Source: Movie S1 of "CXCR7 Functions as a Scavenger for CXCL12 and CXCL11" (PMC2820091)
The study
The authors examine what CXCR7, a receptor that binds the chemokines CXCL12 and CXCL11, does in mammalian cells, human and mouse tissue and zebrafish embryos. Earlier work disagreed on whether it signals or acts as a decoy.

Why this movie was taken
It follows where the receptor is inside living zebrafish embryonic cells. One-cell-stage embryos were injected with mRNA for CXCR7 tagged at its C-terminus with EGFP, so the label is expressed globally. This is the control: a control morpholino was injected, so CXCL12 is present. A companion movie shows embryos with CXCL12 knocked down. Spinning disk confocal time-lapse, single panel, shown in greyscale; brighter means more CXCR7-EGFP. The blue dot is a mark added by the authors to point out a receptor-containing vesicle; it is not a fluorescent signal. The printed clock runs from 00:00 to 03:28, probably minutes:seconds (format not stated), about 3.4 s per frame if so. No scale is given.

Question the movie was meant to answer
Where in the cell is CXCR7-EGFP, and does the marked vesicle's position relative to the plasma membrane change over time when CXCL12 is present?

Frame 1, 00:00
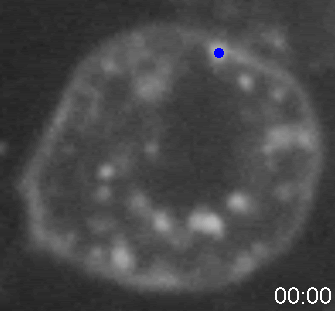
This embryonic zebrafish cell is distributing CXCR7, a seven-transmembrane chemokine receptor, between its surface and its internal membranes. EGFP sits on the receptor's cytoplasmic tail, so the signal follows the receptor and not its ligand. In other cells, CXCR7 is taken up even without ligand and faster with CXCL12 (PMC11760809), and can then return to the surface (PMC3311620); whether uptake needs β-arrestin is disputed between those two studies. Uptake that carries CXCL12 along would suit a decoy; it would not by itself exclude signalling. Here CXCL12 is present but not imaged, so the movie can show whether a receptor-containing vesicle leaves the plasma membrane, not whether CXCL12 makes it leave.

At the start, both pools are occupied: receptor outlines the cell as a fairly continuous, moderate rim, while brighter spots and larger clusters lie in the cytoplasm, probably endosomes. Some could instead be newly made receptor in the secretory pathway, since the injected mRNA drives synthesis in every cell. The large region lacking receptor is probably the nucleus, with several compartments arranged around its edge.

The marked vesicle lies at the cell edge, its halo merging with the membrane signal. It may be budding inward, docked or arriving from inside; a single frame cannot separate these, nor show whether it carries CXCL12.

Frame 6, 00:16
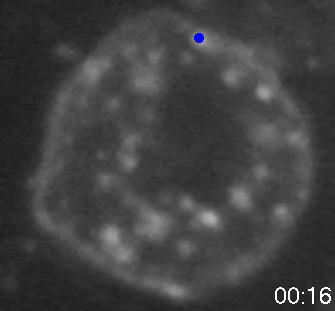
The marked receptor-containing vesicle stays at the plasma membrane for these 16 s, its halo still merging with the rim. It shifts, but the nearby cell edge and a neighbouring vesicle shift similarly, so most of this is probably the cell moving and changing shape rather than transport into the cytoplasm. The halo does not disperse into the membrane, which argues against an exocytic vesicle that has just fused. Slow budding or tethering beneath the cortex both remain possible; in other cells, a clathrin-coated pit commonly takes tens of seconds to a minute or more to mature.

The deeper pool is more dynamic. A receptor-rich cluster reaching the membrane on the marked side of the nucleus resolves by 00:13 into an inner and an outer body, then dims, while a compartment between it and the marked vesicle brightens just under the surface. Endosome fission and fusion could do this, as could compartments drifting through the thin optical section. The rim persists, so CXCR7 still occupies both surface and internal membranes.

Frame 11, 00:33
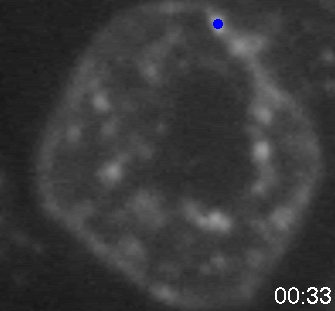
The marked CXCR7 vesicle still has not entered the cytoplasm. It becomes a more compact spot but stays on the membrane, so 33 s of contact makes a brief exocytic visit less likely and favours slow budding or tethering. It is displaced together with the cell edge, which is remodelling: from about 00:19 the surface beside it flattens and then draws inward toward the nucleus, leaving a receptor-rich patch at the shoulder by 00:33. Cortical actomyosin tension or pushing by a neighbour could cause this; the patch may be folded membrane rather than receptor newly clustered for uptake.

As the surface draws in, a bright subsurface compartment meets the rim at 00:23, then a dimmer spot lies just inside by 00:33. That contact is therefore not good evidence of fusion. Along the same side of the nucleus, separate spots give way by 00:26 to one brighter, elongated body, consistent with endosomes moving together or fusing, though movement through the optical section could mimic this.

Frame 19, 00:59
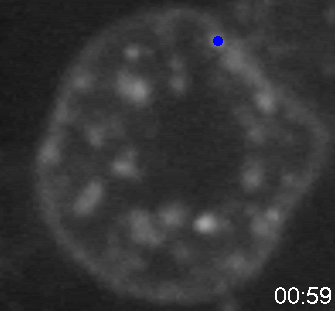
The marked CXCR7 vesicle is still associated with the plasma membrane after almost a minute. It holds its place on the rim until 00:56, then shifts toward the cell interior by 00:59 and now lies at or just inside a fainter rim. The neighbouring receptor-rich surface also draws inward, so this could be membrane folding rather than scission; separation from the rim would have to persist to count as internalization.

Farther along the same side, the cell pushes out a smooth bulge from about 00:46, prominent by 00:49 and more angular by 00:56. CXCR7 lines its edge while most nearby compartments stay beside the nucleus, which resembles a pressure-driven bleb, though actin was not imaged.

Below the nucleus, the elongated receptor-rich body becomes part of a beaded row reaching toward the membrane by 00:42–00:49, then is replaced by a compact bright spot by 00:56. Endosomes probably move and remodel along shared tracks here, but motion through the section prevents calling fusion.

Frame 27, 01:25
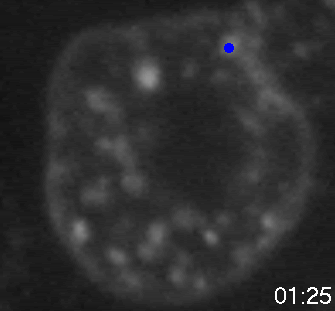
The marked CXCR7 vesicle stays with the plasma membrane until 01:16, so its slight inward shift at 00:59 was not lasting internalization. By 01:22–01:25 it lies just inside the corner where two stretches of rim meet, but the cell surface also spreads outward here. This could be early separation after scission, or an attached vesicle whose surrounding membrane has changed shape; its halo still meets the rim signal.

The receptor-rich surface beside it thickens and brightens through 01:16, then thins and dims, which fits folded membrane or subsurface compartments better than stable receptor clustering. Meanwhile the earlier bulge rounds and partly withdraws, and from 01:09 the cell expands a broad new shoulder on its opposite side, probably by shifting cortical tension and internal pressure.

Across the nucleus from the vesicle, two compartments align as an elongated body at 01:02 that fades by 01:12. Between 01:16 and 01:19 the pattern of spots changes across the whole cell at once, many appearing together, including a large one beside the nucleus. Endosomes do not form or travel that synchronously, so the optical section probably moved to a different depth, and appearances at this moment say little about traffic.

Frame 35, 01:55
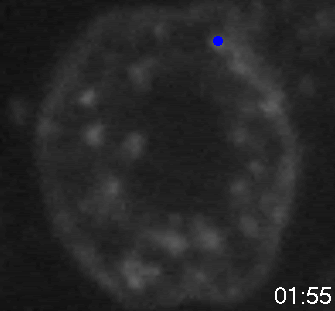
The marked CXCR7 vesicle shows no transport deeper into the cell for about 30 s, but it becomes hard to follow. Its halo fades from 01:29 and barely stands out from the neighbouring receptor signal at 01:32. At 01:48 the marked site lies nearer the cell edge with almost no halo, then a clearer spot returns at the end of the receptor-rich surface by 01:52–01:55. The vesicle may be dipping out of the thin optical section, or different structures may be marked in turn, so its identity already rests partly on the authors' tracking. A detached vesicle held in the cortex or one still attached by a neck would both fit; scission remains unproven.

The cell meanwhile relaxes its earlier bulge and shoulder into a smoother, longer oval, probably as cortical tension evens out, so part of the vesicle's displacement is whole-cell movement.

The large compartment beside the nucleus stays bright until 01:32, then dims steadily, elongates by 01:38–01:42 and is faint by 01:48. Endosome tubulation or fission could do this. A compartment near the far rim instead persists until 01:52 and fades within one frame, and another flashes near the vesicle only at 01:38, so compartments probably cross the section individually, which is likelier than receptor loss.

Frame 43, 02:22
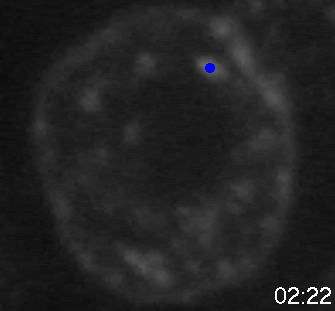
A CXCR7 vesicle now lies in the cytoplasm, clear of the plasma membrane, the first separation that lasts. At 01:58 the mark sits beside the rim with almost no halo; one frame later, at 02:02, it sits on a bright, compact vesicle farther inside, and a dark gap persists to 02:22, when the vesicle lies near the nuclear edge about a tenth of the cell's width from the rim. The neighbouring rim does not follow it inward, so membrane folding does not explain the position well.

If this is the same vesicle, it crossed within about 3 s, suggesting release from a tether and then probably motor-driven transport. However, it becomes abruptly brighter as it appears inside, and a receptor spot appears at the rim corner at 02:02, becoming distinct by 02:15. A different vesicle entering the optical section, with the original left at the corner, is therefore a serious alternative. Scission is plausible but was not seen.

The vesicle's halo brightens at 02:15 as the pattern of compartments changes across the whole cell, so a shift in optical section is likelier than fusion; its elongation by 02:22 could be tubulation. The surface rim persists, so uptake has not emptied the membrane pool. Internalization fits scavenging, but CXCL12 cargo is not visible.

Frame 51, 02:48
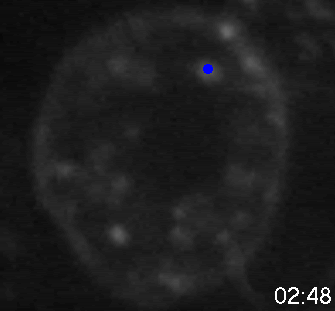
The marked CXCR7 vesicle stays inside, parked in the thin cytoplasm between the plasma membrane and the probable nucleus. The gap present since 02:02–02:05 has now lasted more than 40 s, so this vesicle is stably separate from the visible rim. It goes no deeper, and its small shifts partly follow the cell, so it has paused, probably through tethering or because the nucleus blocks a direct path. Its elongated halo rounds up by 02:35–02:38 with no partner visibly merging or splitting off, so the earlier stretching gives little support for lasting fusion; a transient tubule or a change in orientation would fit.

A second receptor spot persists at the rim corner near the vesicle's former site and is brightest at 02:48. It may be an endocytic site, a docked endosome or the vesicle marked earlier.

Other compartments change abruptly: a large body at the far side of the nucleus appears at 02:31, then fades into patches by 02:48, while one beside the marked vesicle flashes at 02:44. The whole-cell pattern also jumps at 02:31 and 02:48, so these changes are probably shifts in optical section. CXCR7 persists on the rim. The cell's taper opposite the vesicle, and a thin receptor-bearing process there, first appear with the 02:48 jump, so contraction cannot be inferred from them; the process could be a filopodium or membrane drawn out at a neighbour.

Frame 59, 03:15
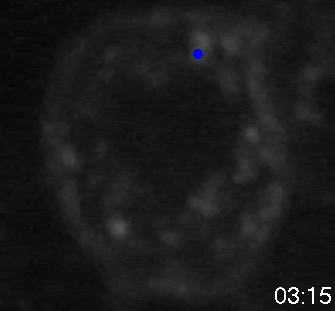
The marked CXCR7 vesicle reverses and regains contact with the cell edge. From 02:58 it approaches the corner of the plasma membrane. By 03:05 its signal runs into the end of the rim, and at 03:08 a thin strand of receptor signal bridges the vesicle and the corner, with short arms giving it a branched outline. This could be a membrane tubule, as recycling endosomes form in other cells, or a tether or neck; overlap of close structures remains possible, and delivery of receptor to the surface was not seen. Such a return fits local cycling near the cortex better than steady transport toward a deep lysosome.

By 03:11 the mark lies away from the strand, on a faint body beneath a brighter one, and the pair still touch at 03:15. They may be docking, but either could be the vesicle followed until 03:08, so identity is uncertain here.

Across the nucleus, one bright compartment persists throughout, while others align along the nuclear flank by 03:08–03:11. The cell's tapered end becomes a flat face with angular corners by 03:01, which would fit contact with unseen neighbours as well as cortical contraction. The rim grows fainter and broader, probably because the membrane tilts through the section rather than losing receptor.

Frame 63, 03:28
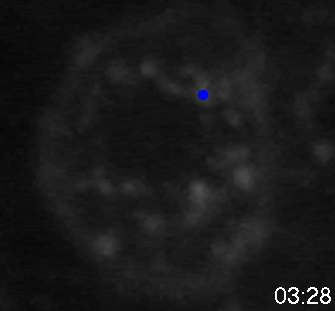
The marked CXCR7 vesicle ends well inside the cell, beside the probable nucleus. It barely moves until 03:18, drifts inward through 03:25, and its mark then makes the largest displacement by 03:28, about a tenth of the cell's width. Motor-driven transport could do this, but between those two frames the pattern of compartments changes across the cell, the nuclear border beside it recedes and the receptor-free region shrinks, so a shift in optical section may account for much of the final jump.

The vesicle and its touching partner give way to one round, bright halo by 03:18. Fusion is possible, but one of the pair may simply have left the section. By 03:28 the marked spot lies at the end of a beaded, branched row along the nuclear edge, perhaps clustered endosomes or tubules.

With CXCL12 present, then, the marked vesicle goes from membrane to interior, touches the edge again and ends inside, consistent with receptor internalization and local cycling. The movie shows neither ligand cargo nor lysosomal delivery, and CXCL12 dependence requires the knockdown comparison.

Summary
CXCR7-EGFP occupies two pools in this embryonic cell: the plasma membrane and many internal compartments, probably endosomes plus some secretory membranes, around a receptor-free region that is probably the nucleus. In other cells CXCR7 cycles between such pools, even without ligand (PMC11760809). The marked vesicle stays at the membrane from 00:00 to about 01:16, moving with a surface that flattens, bulges and relaxes. From 01:22 to 01:58 it sits at or just inside the rim and fades at times almost to background. At 02:02 a bright vesicle carries the mark farther inside, and its gap from the rim lasts; it pauses near the nuclear edge, returns toward the corner, where a receptor strand bridges it to the rim at 03:08, then ends in a beaded row beside the nucleus by 03:28. This fits local cycling between cortex and peripheral cytoplasm. At 01:19, 02:15, 02:31, 02:48 and 03:28 the compartment pattern changes across the whole cell within one frame, probably because the optical section shifted, so appearances and fading then are not good evidence of traffic. Signal falls steadily by about two-thirds everywhere, probably mainly through bleaching, and does not show receptor loss.

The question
CXCR7-EGFP is at the plasma membrane and in internal compartments throughout, and the marked vesicle changes from membrane to interior with CXCL12 present. The movie answers the localization question clearly and the vesicle question partly. The vesicle is on the rim at 00:00 and 00:33, beside it at 01:55, separated at 02:48, in contact again around 03:05–03:08, and beside the nucleus at 03:28. Internalization is a reasonable reading, but the nearly absent halo at 01:58, the sudden bright one at 02:02 and the two candidates at 03:11 make identity depend on the authors' tracking. In the companion CXCL12-knockdown movie, a marked vesicle also sits near the rim, lies inside, returns to it and lies inside again, so such movement does not require normal CXCL12 levels. One vesicle per condition cannot show a rate or a smaller CXCL12 effect, and neither movie shows cargo or degradation.

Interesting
1. A CXCR7 spot appears at the membrane corner at 02:02, is distinct by 02:15 and is brightest at 02:48, near the marked vesicle's former site. This could be an endocytic hotspot, or the original vesicle still there after a tracking switch. Confidence in the spot is high, in its identity low. Photoconvertible CXCR7 with fast volumetric imaging and a clathrin marker would separate these.

2. The vesicle regains contact with the cell edge about a minute after separating, with a strand bridging it to the corner at 03:08. This could be a recycling tubule. Confidence in contact is moderate, in recycling low. A pH-sensitive surface tag on CXCR7 with a recycling-endosome marker, with and without CXCL12, could test whether receptor returns to the surface.

3. The surface bulges from about 00:46 and later withdraws, with CXCR7 lining its edge, resembling a bleb. Membrane folding and tension might affect when vesicles leave. Confidence is moderate for shape change, low for any link. Imaging a neutral membrane marker, F-actin and myosin alongside CXCR7, with and without myosin inhibition, across many vesicles would test it.

